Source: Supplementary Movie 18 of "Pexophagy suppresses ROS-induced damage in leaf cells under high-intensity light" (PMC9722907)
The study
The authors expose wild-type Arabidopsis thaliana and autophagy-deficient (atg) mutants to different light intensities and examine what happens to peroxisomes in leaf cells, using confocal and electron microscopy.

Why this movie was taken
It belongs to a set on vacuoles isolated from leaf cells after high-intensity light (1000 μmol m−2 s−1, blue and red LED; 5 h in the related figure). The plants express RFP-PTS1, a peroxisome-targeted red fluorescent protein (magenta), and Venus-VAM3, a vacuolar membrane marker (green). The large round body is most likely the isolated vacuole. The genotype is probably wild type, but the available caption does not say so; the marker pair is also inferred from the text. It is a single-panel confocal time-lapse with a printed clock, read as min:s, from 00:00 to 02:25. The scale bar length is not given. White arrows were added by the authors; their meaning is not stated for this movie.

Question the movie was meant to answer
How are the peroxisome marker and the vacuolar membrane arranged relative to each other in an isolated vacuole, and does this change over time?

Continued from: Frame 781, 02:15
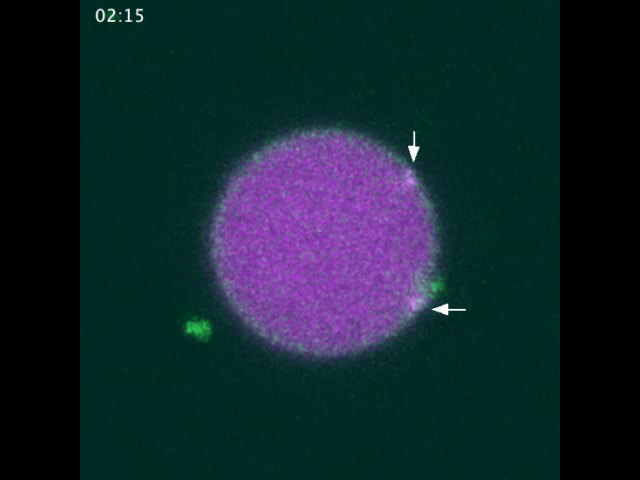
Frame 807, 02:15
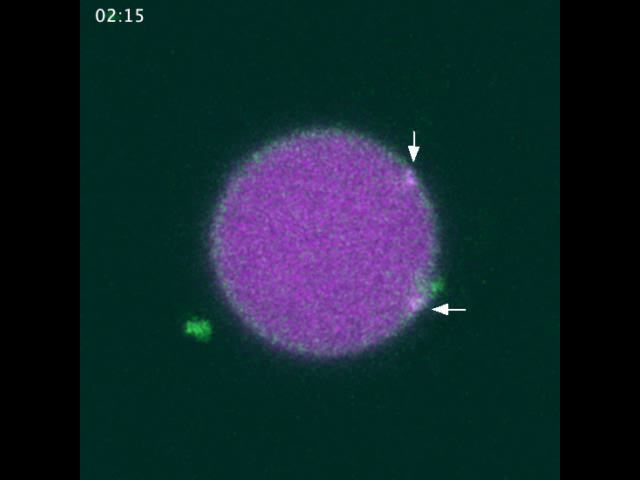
The vacuole shows no new behaviour, because this is still the 02:15 time point: the clock does not advance, and the free Venus-VAM3 fragment and the outer knob, both mobile earlier, stay exactly in place. It cannot show whether the upper body has stopped sliding.

The held view helps with the arrangement. At the upper site, the body is a short streak lying along the tonoplast, brighter than the lumen, with its outer edge nearly flush with the boundary. The Venus rim runs up to it on both sides, but no separate Venus line is resolved outside it, so "just inside" is less certain here than I implied; it could lie within a shallow fold of the tonoplast itself. At the lower site, the outer Venus knob sits to one side of the pale inner body rather than directly opposite it, which modestly supports two separate structures. Peroxisome material held at the membrane remains plausible at both sites, but enclosure is unproven.

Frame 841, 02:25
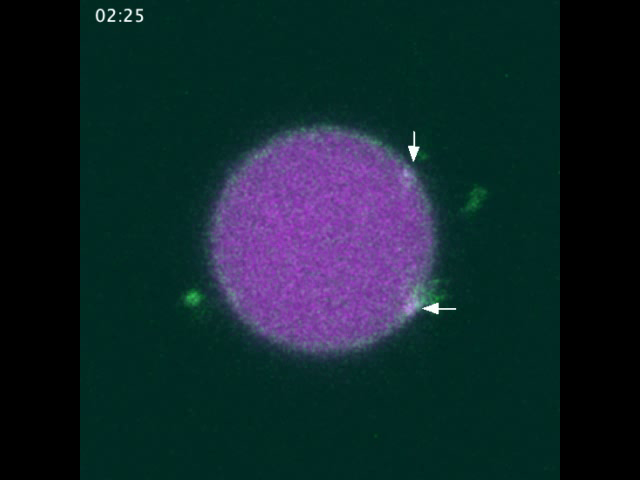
The vacuole ends the recording with both marker-rich bodies held at its boundary and nothing seen crossing the tonoplast. The upper body still wobbles: at 02:20 it moves about 4° farther toward the lower site and reaches slightly inward, then swings back about 6° by 02:25 and fades a little. A body anchored loosely at the membrane would do this, and tilting out of focus explains the fading better than digestion.

The lower body keeps its place and grows paler by 02:25, with RFP and Venus-VAM3 strongly overlapping. The outer knob loosens into a fan without an RFP core. Its base now adjoins the inner body, so the two may be linked across or through a tonoplast fold, which makes them less clearly separate than I argued. Free Venus-positive fragments change shape and drift past with little RFP, as shed membrane would.

Over the movie, the upper site has travelled roughly 40° around the tonoplast, always toward the lower site on average, while the lower site has stayed almost still. The persistent overlap fits peroxisome material held at the vacuolar membrane, mobile at one site and anchored at the other. Without a lasting closed rim, neither enclosure nor active microautophagy is shown. The nearly steady width in this last interval and the RFP-filled lumen indicate an intact vacuole.

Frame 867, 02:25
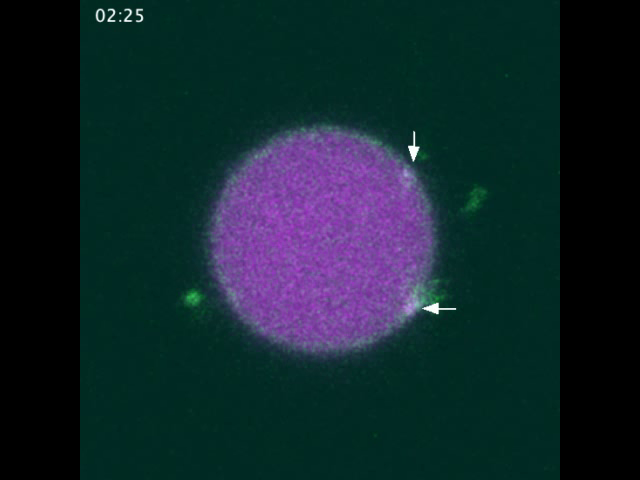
The vacuole shows no new behaviour, because the 02:25 time point is held on screen: the clock does not advance, and even the free Venus-VAM3 fragments, which normally shift within 5 s, stay fixed. The stillness says nothing about whether uptake has stopped.

The held view offers one useful control. The free fragment on the side of the vacuole away from the arrows is rich in Venus and carries only a weak signal in the RFP channel, about a third as strong as its Venus. In the upper body the RFP excess over its surroundings about equals its Venus excess, and in the lower body it is only slightly smaller. Venus bleed-through alone is therefore unlikely to explain the overlap. Diffuse RFP in the lumen can still contribute to it, so peroxisome material at the tonoplast remains plausible but unproven.

The upper inner spot can be followed, with gaps in focus, back to the Venus-rich contact beneath the body that sat outside at the start. The site is therefore probably the same one, but the body itself was lost from view, so this does not show that it went in.

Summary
Venus-VAM3 marks the tonoplast; RFP-PTS1 reports peroxisome matrix. In yeast, vacuoles receive worn peroxisomes in autophagosomes or by direct engulfment (PMC3986517). This vacuole, probably from a high-light-treated leaf cell, stays round with a diffuse RFP-filled lumen, perhaps from earlier digestion. From 00:00 to 00:20, an RFP-containing body with a patchy Venus rim stays tethered outside the upper site, then leaves the section by 00:25 with no uptake seen. Its Venus-rich contact persists and travels about 40° around the tonoplast by 02:25, toward the lower site, with a pause around 00:40–01:05 and wobbles of 5–10° after 01:50. The lower site hardly moves; a Venus-rich tangle refolds outside it while a membrane-rich patch persists just inside. Lumenal RFP exceeds the display ceiling until about 01:10, then falls by about 43% between 01:30 and 02:25. As it falls, RFP-rich bodies become visible at both sites; the lower one briefly appears rimmed at 01:50. The vacuole's section narrows 5% at 00:05 and widens 7–8% at 01:10, probably focus changes. Outer flaps and free fragments keep moving, but no cargo visibly crosses the tonoplast.

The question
The movie answers partly. RFP material lies against Venus-labelled tonoplast, and the arrangement shifts over time. At 00:00–00:20 an RFP-containing body sits outside, largely wrapped in membrane; from about 01:20 to 02:25 RFP exceeds its surroundings, beside or overlapping Venus, in bodies at or just inside the boundary. This fits peroxisome material held by vacuolar membrane, as in microautophagy. The upper inner spot probably occupies the outer body's former attachment site, but the body itself is lost by 00:25, and the saturated lumen hides what lay inside then, so movement from outside to inside is not shown. Tonoplast folds and the single section leave closed enclosure unproven: persistent association is supported, uptake is not.

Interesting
1. Lumenal RFP fades while the bodies' RFP excess over it does not (compare 01:40 with 02:15; earlier frames are saturated). Their RFP may be a separate, perhaps membrane-enclosed pool. Low to moderate confidence: focus also matters. Another RFP-filled vacuole (Supplementary Movie 21) also fades during scanning, which favours bleaching over leakage. Bleaching the lumen alone and following recovery would test exchange; unscanned control vacuoles and dye in the medium would test leakage.

2. The tonoplast stays flattened or cornered at the lower site, where Venus-rich membrane persists. Attached membrane may pull or stiffen it locally, or VAM3 may gather in a specialised domain. The persistence is clear; the cause is uncertain. Three-dimensional imaging with a second tonoplast marker, then correlative electron microscopy, would separate folding from VAM3 enrichment.

3. The upper site moves about 40° in 145 s while the lower one barely moves, so simple in-plane rotation of the vacuole cannot explain it. It may slide in a fluid tonoplast, while the lower site is anchored. Moderate confidence in the relative movement, lower in one continuous identity, because the spot fades and the focal plane shifts at 01:10. Fast volumetric tracking in wild-type and *atg* vacuoles would test continuity and autophagy dependence.

